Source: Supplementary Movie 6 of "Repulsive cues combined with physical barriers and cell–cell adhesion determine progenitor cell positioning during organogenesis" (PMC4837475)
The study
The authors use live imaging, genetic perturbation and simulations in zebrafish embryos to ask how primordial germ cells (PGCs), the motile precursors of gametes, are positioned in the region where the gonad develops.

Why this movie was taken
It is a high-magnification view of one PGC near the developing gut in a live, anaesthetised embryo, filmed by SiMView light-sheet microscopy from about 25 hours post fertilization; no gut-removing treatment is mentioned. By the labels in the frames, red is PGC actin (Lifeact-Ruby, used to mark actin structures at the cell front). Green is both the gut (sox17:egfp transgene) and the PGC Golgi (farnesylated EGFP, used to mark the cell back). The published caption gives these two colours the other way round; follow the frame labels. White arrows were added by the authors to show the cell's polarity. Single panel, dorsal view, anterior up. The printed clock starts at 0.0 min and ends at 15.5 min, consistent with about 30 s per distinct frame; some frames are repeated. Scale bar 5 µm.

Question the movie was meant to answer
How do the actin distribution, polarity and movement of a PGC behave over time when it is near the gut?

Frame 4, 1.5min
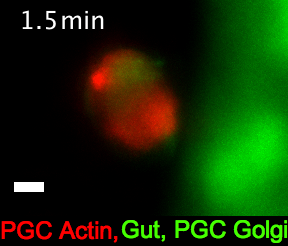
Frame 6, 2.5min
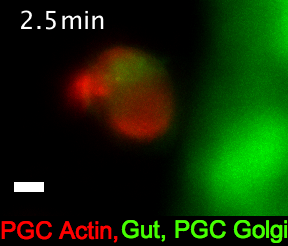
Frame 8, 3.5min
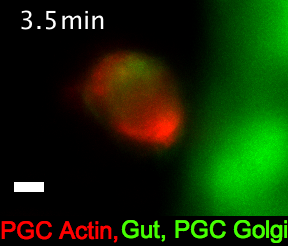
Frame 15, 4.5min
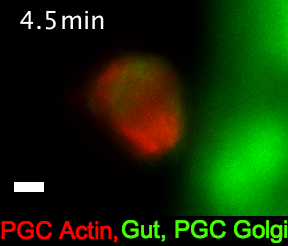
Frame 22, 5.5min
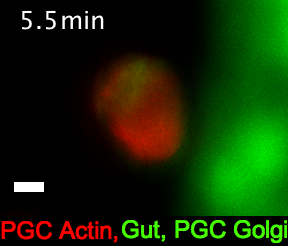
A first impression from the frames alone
Actin fronts keep re-forming in one sector of the cortex, including before marked gut contact. Seen: Lifeact-Ruby concentrates on the outer or outer anterior flank at 1.0-2.5, 5.0, 7.5-10.0 and 13.5-15.5 min, and the first episode precedes the contact label at 4.0 min. Inference: this sector may be primed by cortical memory, residual weak cortex, membrane reserve or a cue from surrounding tissue, so gut contact would tip the balance toward an existing alternative front rather than create one. If so, the escape direction would be partly set before the collision.

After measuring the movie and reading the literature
A germ cell flips polarity before labelled contact
In one fish germ cell, filmed to show that touching the gut is followed by a reversal of polarity, a strong actin-rich front had already formed and faded on the side away from the gut 1 to 3 minutes into the movie, before the frame marked as contact, although an earlier unmarked touch cannot be ruled out.

Zebrafish germ cells near the gut turn away after touching it, and this movie is the paper's worked example. The paper describes an actin front meeting the gut, then minor actin structures at the side and back, then a new front there. I measured actin around the rim through time to ask whether the alternative front really comes afterwards.

What cannot be tested comes first. There is one cell with one pre-label episode, no 3D time of contact, no gut-free actin control and no cortex marker. Cause and mechanism are therefore inference.

What is seen: from 1.0 to 3.0 min, before 'Contact' at 4.0 min, the side away from the gut carries up to 2.5 times the median rim signal and bulges outward. That is stronger than the authors' two-arrow state at 5.0 min (1.5) and comparable to the labelled 'new front' at 8-10 min (1.6-2.2). It falls to background, fires again at 8-10 min, and forms the escape front at 14-15.5 min. Raw grey levels agree and the cell-body signal stays steady.

The first reader's 'one sector' needs narrowing. Fronts alternate between an outer zone about 80 degrees wide (19 of 30 clear points) and a gut-side/posterior zone (10 of 30). Raw values show the same switching. The Golgi lies anterior, beside the outer zone, until about 11.5 min.

The strongest objection is an earlier touch. At 1.5 min the cell's edge came so near the blurred gut edge that the gap matches the contact phase at one of six threshold pairs and exceeds it by at most 0.5 um at the others; a gut-facing patch lit up and the cell backed off. Against this, the outer rise was clear at 1.0 min, when the gap was outside the contact range at all six. I favour spontaneous polarity change, known in these cells, at about 0.5 against 0.35.

No other movie repeats it clearly (0 of 3 opened): Movie 7 is contaminated, and Movies 5 and 8 lack actin. A primed patch is not shown; the zone also simply faces away from the gut.

Figure 6c jumps from 0 to 4 min and omits the early front. The broader notion is in print: a later review says that at the notochord existing actin opposite the barrier defines the new front. What remains is an undescribed detail in one cell. It limits what this example proves about contact causing the flip; it does not bear on the 29 of 42 encounters in the paper.

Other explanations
1. Earlier, unlabelled touch. FOR: gap falls from 5.7 to 3.7 um by 1.5 min, where it is barely distinguishable from the labelled-contact phase (equal at 1 of 6 threshold pairs, 0.2-0.5 um larger at 5); a gut-facing patch (322 deg, 1.53x) appears then; the cell next backs off. AGAINST: the outer rise is already clear at 1.0 min, when the gap is outside the contact range at 6 of 6; the authors marked contact at 4.0 min. Contact before the movie starts is also possible. Likelihood about 0.35; if right, the movie holds two contact-linked flips and the finding loses most of its interest.
2. Primed cortical patch or memory. FOR: same ~80-deg zone before and after the label. AGAINST: signal is at background (0.85-1.08) for 5.5-7.5 min, the peak wanders, the gut-side zone also recurs, no ERM, myosin or membrane marker; reported amoeboid memories last about 20 s and 2 min in other cells. About 0.1 as a distinct mechanism.
3. Geometry or outside cue (long cell axis, free space away from the gut). Fits all episodes, cannot be separated in one cell, and may act together with any of the others.
4. Artefact. Repeats, annotations, gain and normalisation checked. Cell roll or limited view could hide other foci. About 0.05 for explaining away the first episode.

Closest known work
NEAREST, PMC8260996 (opened), zebrafish PGC review. Same: at the notochord, actin brushes fall at the contact side while 'the unaffected actin brushes at the opposite side define the new front', which is essentially the tip-the-balance idea. Differs: notochord; for the gut it says leading-edge brushes are lost and a new front is generated. Left as new: in one PGC beside the gut, an outer front appears and fades before labelled contact and returns to the same zone after it. Its primary source PMC7821905 could not be opened, so it may contain more.
PMC10110502 (opened): stiff gels change PGC actin polarity; non-contacting cells controlled for periodic tumbling. Differs: artificial barrier, no site tracking in passages read.
PMC7588466 (opened): sequential blebs mostly 0-40 deg apart, some 160-180 deg. Differs: no gut contact, shorter times.
PMC7877599 (opened): memory of pseudopod position in other cells, shorter.
PMC12967139 (opened): PGCs at 24-26 hpf have distinct front-back polarity, which mildly counts against routine two-sidedness; no contact test in passages read.
PMC7896345 not available. PMC12757058 seen only as a search result.

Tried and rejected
Repeated frames as new events: removed. White arrows inflating red: masked; the 1-3 min episode has no annotation on the cell. Gain or bleaching: body median stable. Normalisation causing alternation: raw values also alternate. One exclusive sector: rejected. Movie 7 map was manually seeded and contaminated, so it is not used either way; its final anterior front matches its starting arrow, but that is also the open path. A check's scale-bar code failed (area infinite); replaced by 30 px = 5 um. Golgi angles after about 12 min and some gaps at 14-15.5 min are unreliable (annotations, haze). The anterior/gut-side rim (7-52 deg) never exceeds 1.3 after smoothing, but its raw maximum rises briefly at 1.5 and 14.0 min (141, 162).

